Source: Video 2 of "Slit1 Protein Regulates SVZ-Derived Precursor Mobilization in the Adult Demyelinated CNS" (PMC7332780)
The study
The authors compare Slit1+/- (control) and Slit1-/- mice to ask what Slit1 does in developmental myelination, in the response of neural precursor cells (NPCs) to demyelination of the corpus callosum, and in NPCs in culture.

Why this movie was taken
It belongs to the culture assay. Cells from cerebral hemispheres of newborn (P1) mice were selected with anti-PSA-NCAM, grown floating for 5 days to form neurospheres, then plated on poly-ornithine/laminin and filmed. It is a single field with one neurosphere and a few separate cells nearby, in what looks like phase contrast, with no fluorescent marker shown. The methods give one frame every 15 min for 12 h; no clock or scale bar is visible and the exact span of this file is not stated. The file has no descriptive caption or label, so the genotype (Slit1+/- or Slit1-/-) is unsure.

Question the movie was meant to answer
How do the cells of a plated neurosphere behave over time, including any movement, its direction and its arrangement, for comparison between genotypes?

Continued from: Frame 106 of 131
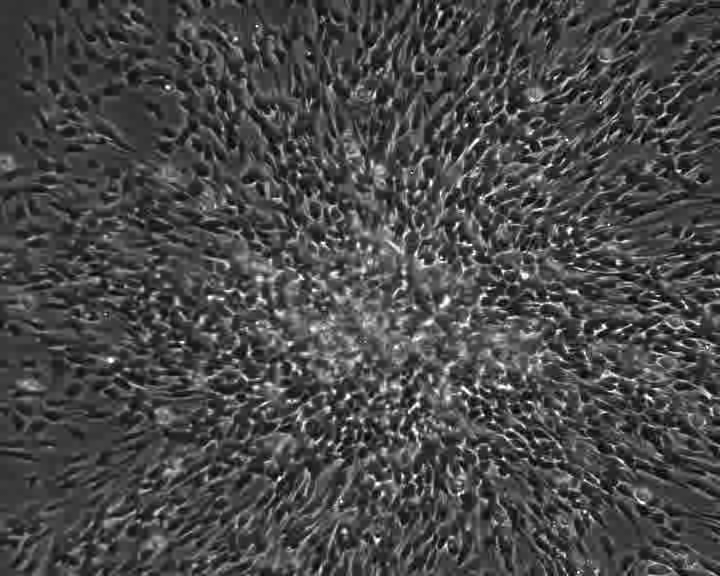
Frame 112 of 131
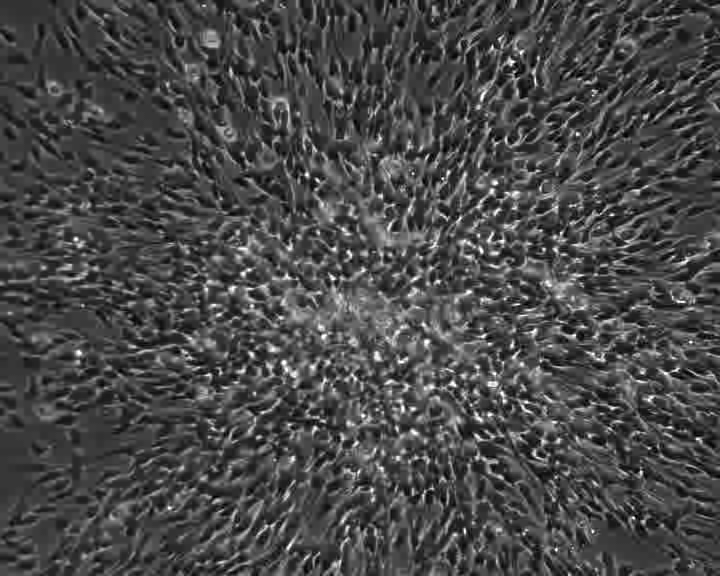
The former core changes little: its precursors remain a low, unaligned mound within a radially ordered layer. The grainy patch looks smaller, with a few wisps, but the mound hardly dims overall, so settling is slow here. Outward-pointing cells still begin at the margin of the centre on the fan side, no closer than before, whereas the opposite flank holds many small, bright, rounded cells. These may have just come down from the pile and lack polarity, although a focus change could also make them look rounder.

At the periphery, the open notch empties partly again, and cells thin out along the adjoining field edge, so the even distribution I described did not last. Probably cells keep moving through or rejoining neighbours.

Ring-like rounded cells gather over and beside the notch. At least four hold position between two distinct pictures at the end of the interval while neighbours crawl on, which suggests tethering or weak anchorage rather than free drift. No daughters are resolved, so mitosis remains possible but unproven.

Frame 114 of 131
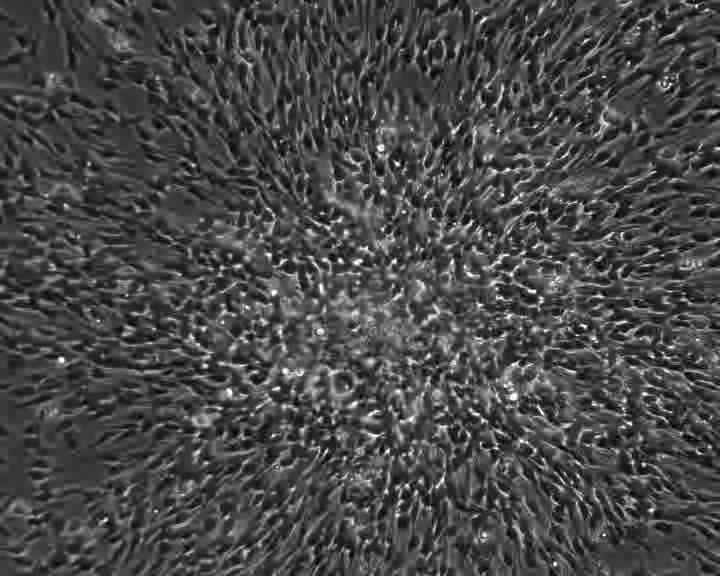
The precursors in the former core keep settling into a low, broad layer. The central haze thins to scattered grain and one faint streak, and many of the small, bright, rounded cells on the flank opposite the fan give way to duller, irregular ones. They have probably flattened as traction on laminin spread them, though a focus change could dim them too. They remain short and crowded, and elongated radial cells still begin farther out, so settling seems to come before polarisation. The fan keeps its radial order; its innermost cells look shorter, but its alignment does not fall measurably.

The ring-like cells that held their places over and beside the notch are gone, and others appear elsewhere, including one over the core. Cells everywhere have moved farther than in an ordinary step, so pictures are probably missing here, and the rings may have divided, respread or detached unseen. Their earlier steadiness still points to weak anchorage rather than free drift. Small bare pockets persist between streams.

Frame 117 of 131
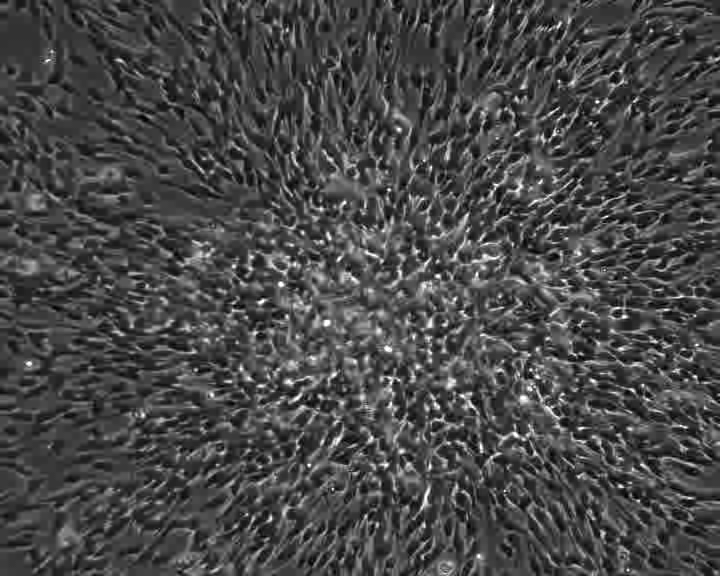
The precursors around the former core again look elongated in places, without a sure inward advance of radial order. At the base of the fan, cells are slender and outward-pointing, and on the opposite flank some short, crowded cells give way to longer profiles fanning away from the centre. This agrees with settling before polarisation, with traction on laminin probably aligning cells as crowding eases. However, alignment varies as much between neighbouring pictures as across this interval, so focus and image sharpness could account for it. A compact bright body beside the core barely shifts, so field drift does not. The middle stays a grainy carpet of short, unaligned cells, perhaps because neighbours still press from every side.

At the periphery, cells enter a bare pocket at one field edge, while the open notch again loses some of its scattered cells, so occupation remains reversible. The ring-like cell over the core disappears and others appear elsewhere without resolved daughters, which leaves both mitosis and loose attachment open.

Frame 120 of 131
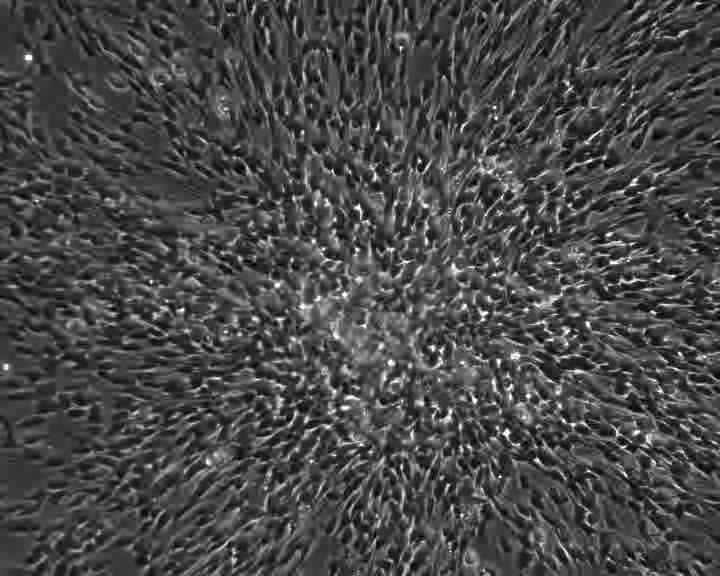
The precursors keep strong radial order in the fan, around a centre that stays unaligned. At the base of the fan, the wisps of haze clear and cells point outward, although they are short rather than slender. Orientation may therefore come before full elongation there, which refines my simple sequence of settling and then polarising. Easing crowding probably lets traction on laminin align them, but focus may contribute. Other flanks do not show the same inward gain, so it is local. A patchy haze persists at the centre, so some cells probably remain stacked.

Two compact bright bodies near the edge beside the open notch shift outward. In the first, ordinary step the one beside the core holds its place, so field drift is not the cause; the edge bodies may be loose cells or debris carried by migrating neighbours. By the last picture the body beside the core can no longer be identified there. Cells thin out along part of that edge, so occupation there still turns over. Ring-like cells are replaced elsewhere without resolved daughters.

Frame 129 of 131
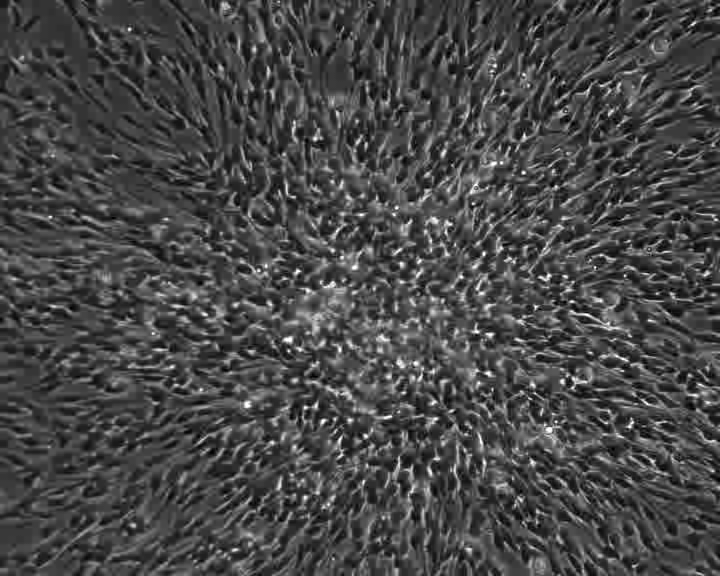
The precursors now form an almost continuous low layer, radially arranged around a broad centre that stays unaligned. The central haze shrinks to a patch on one side, while many short, differently oriented cells occupy the rest of the former core and extend outward into the fan, where outward-pointing cells had lain. The gain in alignment I described there was therefore not lasting: newly settled cells have probably moved into this zone, although focus may make them look shorter. Farther out, radial order persists on all visible sides, consistent with alignment as crowding eases.

At the periphery, elongated cells fill much of one formerly patchy edge, but small openings remain near the notch. One compact bright body there moves outward until it is lost, supporting carriage by migrating neighbours. Ring-like cells again change without traceable daughters, but missing pictures would hide most divisions.

The sphere has largely dispersed by radial migration, but without the genotype or a paired control, this cannot be assigned to the presence or absence of Slit1.

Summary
Neural precursors in a plated neurosphere exchange cell-cell adhesion for traction on laminin, probably through integrins, and crawl outward while the pile behind them flattens. No clock is shown. If each distinct picture is one 15-min step, frame 65 is about 6 h; the rest is irregular and incomplete, and the whole probably exceeds 12 h. At frame 1 the sphere is compact with a short, uneven fringe. By frames 15-31 spindle-shaped cells leave on nearly all sides, aligned radially and mostly touching neighbours, while cells at the front begin to separate; the area covered grows about fourfold from frame 1 to 31. From frame 48 the rim loosens into single cells and short files that form and dissolve. The core keeps most of its width until about frame 58, opens at its margins (frame 65) and collapses into a lower mound (frames 82-106). The front leaves view first on the nearest side, from about frame 31, and on most sides by frame 78. At frame 129 a nearly continuous low layer remains, radial outside and unaligned at the centre. Crowding and free space probably favour outward direction; neither was tested.

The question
The movie partly answers the question. It clearly shows that cells of this sphere disperse outward with radial alignment (frames 1, 31, 65), in a cohesive inner zone and a looser rim, and that the core largely becomes part of the migratory layer (frames 86, 106, 129). Because the front progressively leaves view, final distance and symmetry cannot be measured. Repeated and missing pictures and the missing scale make speeds unreliable, so apparent surges and vanishing cells after frame 66 cannot be taken as events. It does not answer the comparison between genotypes: this is one sphere of uncertain genotype. Another sphere in the paper's first movie also disperses outward into a low layer, but its optics differ and its genotype is not labelled in what I could see, so it is no paired control. Neither the dispersal nor its radial order can be attributed to Slit1 or its loss.

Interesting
First, a broad centre of short, unaligned cells persists inside the radial zone (frames 106, 129). Alignment there stays near random while outer cells remain strongly radial. Crowding from all sides may delay polarisation, or these cells may be a different type. The pattern is fairly certain despite focus changes; the cause is not. Sparse nuclear and membrane labelling, with tracking and fate markers, would test it.

Second, cells enter, leave and re-enter gaps between streams (frames 82-112). Contact preference may compete with exploration; uneven coating alone is unlikely where gaps later fill. I am moderately sure, though cells were not tracked across missing pictures. In migrating neuroblasts, polysialic acid on NCAM is thought to lower adhesion (PMC11178874); removing it with endoneuraminidase or blocking N-cadherin, on fluorescent laminin, would test this.

Third, the core stays wide while outgrowth becomes extensive (frames 31-65). Stored, piled cells may suffice, or proliferation may replace leavers. The best candidate division is outside the sphere: two cells joined by a thinning thread pull apart (frames 1-15), though rounding was not filmed. Some rounded cells hold their places between successive pictures (frames 86-89, 109-112), so they are not simply drifting, but no daughters are resolved. Confidence in proliferation within the sphere is low. H2B imaging, EdU and blocking division would separate these explanations.

